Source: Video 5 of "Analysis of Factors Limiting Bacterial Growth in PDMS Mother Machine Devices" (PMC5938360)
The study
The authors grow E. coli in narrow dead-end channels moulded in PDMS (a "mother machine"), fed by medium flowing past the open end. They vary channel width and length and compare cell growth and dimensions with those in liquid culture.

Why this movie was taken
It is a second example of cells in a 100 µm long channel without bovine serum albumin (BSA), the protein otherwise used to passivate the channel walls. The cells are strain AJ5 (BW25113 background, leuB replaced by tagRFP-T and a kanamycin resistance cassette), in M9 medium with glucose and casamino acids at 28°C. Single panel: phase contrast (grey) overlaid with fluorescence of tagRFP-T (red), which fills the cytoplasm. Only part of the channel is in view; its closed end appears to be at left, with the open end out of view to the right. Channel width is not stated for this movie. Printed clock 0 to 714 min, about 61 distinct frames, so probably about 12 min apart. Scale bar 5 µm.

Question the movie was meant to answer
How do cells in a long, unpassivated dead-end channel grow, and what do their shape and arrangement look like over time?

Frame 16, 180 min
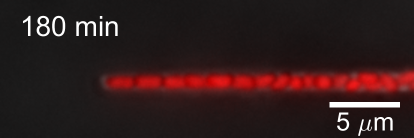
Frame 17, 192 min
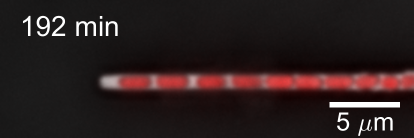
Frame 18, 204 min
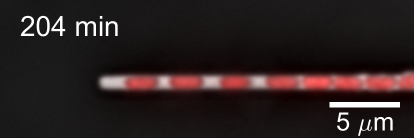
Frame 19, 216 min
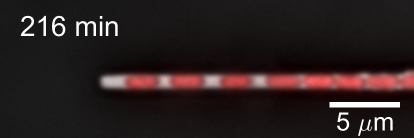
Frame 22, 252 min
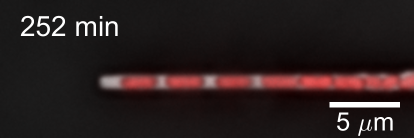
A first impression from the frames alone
The lumen itself seems to narrow by about a third at release, so the PDMS wall may be stretched by growth pressure. The column spans about 1.3 µm at 636 min with rods side by side, but about 0.86 µm in mostly single file at 648 min. The first slide shows a smaller version, from 1.1 to 0.86 µm. If the walls were rigid and the channel already 1.3 µm wide there, cells released into it should show bright fluid along their flanks. Instead the cells nearly fill the visible width, and in the inner gaps the fluid is about as wide as the cells. Two rods of normal width also need more than 1.3 µm unless they overlap in depth or are squeezed. Inference: growing cells may inflate the soft channel, which stores elastic energy and snaps back when the plug yields. Growth-induced pressure is known from other confined microbes. Here the deep cells would be bystanders to pressure made elsewhere. The earlier notes raised wall bulging only as an option; the fluid-width argument favours it but does not prove it.

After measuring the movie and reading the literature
Crowded bacteria unpack, and their channel narrows slightly
When a jam of bacteria in a soft blocked channel gives way, the column of cells narrows by up to a third, but most of that looks like cells falling back into single file: a smaller narrowing of the channel itself is indicated at the second slide only, and the paper already reports that growth pressure widens channels.

The tests that would settle this, labelled walls and stiffer channels, cannot be run on these files, and one that could be run went against half the claim: at the first slide there is no sign that the lumen narrowed.

Bacteria in a long unpassivated channel jam and keep adding mass. The first reader saw the crowded column shrink by a third at release and proposed that the soft wall had been inflated.

The column collapse is real at 2 of 2 slides: 1.09 to 0.84 µm, then 1.29 to 0.85 µm, against quiet steps of SD 0.017 µm. Deep cells change only about 6%, so refocusing does not explain it. Videos 4 and 6 show it at 3 of 3 releases; Video 7 has no comparable collapse and short Video 1 is flat.

The lumen is another matter. At the second slide the phase edges narrow from about 1.3 to 1.15 µm, or only 1.19 to 1.10 µm in 3-frame means. Compared at the same place, the cell envelope before release is wider than the lumen afterwards in 12 of 15 columns, median 0.11 µm. At the first slide this holds in 2 of 15. Across five releases in three movies it is clear in three; in Video 6 the deep control scores nearly as high, so that event is weak. I therefore infer a recoil of 0.1-0.2 µm at the second slide only.

Most of the collapse looks like unpacking from double or tilted rows to single file. Afterwards bright fluid lies beside some mouthward cells. In Video 7 the column grows from 0.94 to 1.32 µm while phase width stays at 1.21-1.22 µm. In Video 8 a double-row column exceeds the later empty lumen by only 0.06 µm before collapsing to 0.81 µm. Nor are deep cells bystanders: they widen before each slide and relax after.

What is seen is column width, row arrangement and faint phase edges. Elastic stretch, pressure and stored energy are untested here. The source paper already gives the explanation: growth pressure widens the channel in phase images, cells form multiple rows or tilt, and sudden release follows (Figure 5; Supplementary Figure 2). It does not plot lumen width through release. Figure 4 and Supplementary Figure 4 cover only channels up to about 50 µm. What remains is a caution: column width is a poor gauge of the wall. Mouthward gaps also stay wider than deep ones, which moulding, lasting set or residual pressure could explain.

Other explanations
1. Cells unpack in a lumen that hardly changes. For: Video 8, where a column reaching 1.36 µm exceeds the later empty lumen at the same place (apparent 1.30 µm) by only 0.06 µm (8 of 10 columns at frame 25; 5 of 10 at frames 21 and 27), then falls to 0.81; Video 7; first slide of the main movie; flanking fluid. Against: 12 of 15 columns at the second slide. As the major part of the column change, 0.8; as the whole of it at the second slide, 0.15.
2. Optical change at release (contrast, focus, halo). Cannot explain the column (deep cells change about 6%), but comparing fluorescence with phase edges carries an uncertainty I put near 0.1 µm, as large as the same-place excess. As the whole apparent lumen change, 0.1-0.2, overlapping rival 1.
3. Cell narrowing: about 6% in deep cells here, about 7% in the paper. Real, too small.
4. For the wider mouthward gaps after release: channel moulded wider, pressure persisting, or lasting PDMS set. Not separable.

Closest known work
Nearest, opened: PMC5938360, the source. Same: this movie and its companions, channel widening by growth pressure, multiple rows, sudden release. Left as new: only a size correction (column width is a poor gauge of wall position). PMC10673418 (opened, passages): PDMS channels of 20-100 µm widen under pumped flow; cause is flow, not growth. PMC13170230 (opened, passages): S. aureus division slowed in tapered submicrometre channels; walls act on cells rather than the reverse. PMC9028424 (opened, passages): multi-level bacterial growth channels; no growth-driven widening in those passages. PMC7576201 (abstract only): channel width sets E. coli width and division time. Yang et al. 2015, the source's stress analysis, was not found and not read. Growth-driven pressure in other microbes is general knowledge; search returned nothing relevant.

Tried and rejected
Claim of lumen narrowing at both slides: dropped after the same-place test (2 of 15 columns at the first slide). My earlier recoil of 0.15-0.25 µm: lowered to 0.1-0.2 and limited to the second slide. Phase half-maximum before the first slide: nonsensical 0.4-1.9 µm. First crop cut off the channel; its widths were discarded. Checked and excluded for the column: splices, saturation, focus. Same-place test has a bias: deep controls give 0 or 2 of 15 columns in the main movie but 8 and 10 of 15 in Video 6, so the Video 6 mouthward count (11 of 15) is not distinctive.

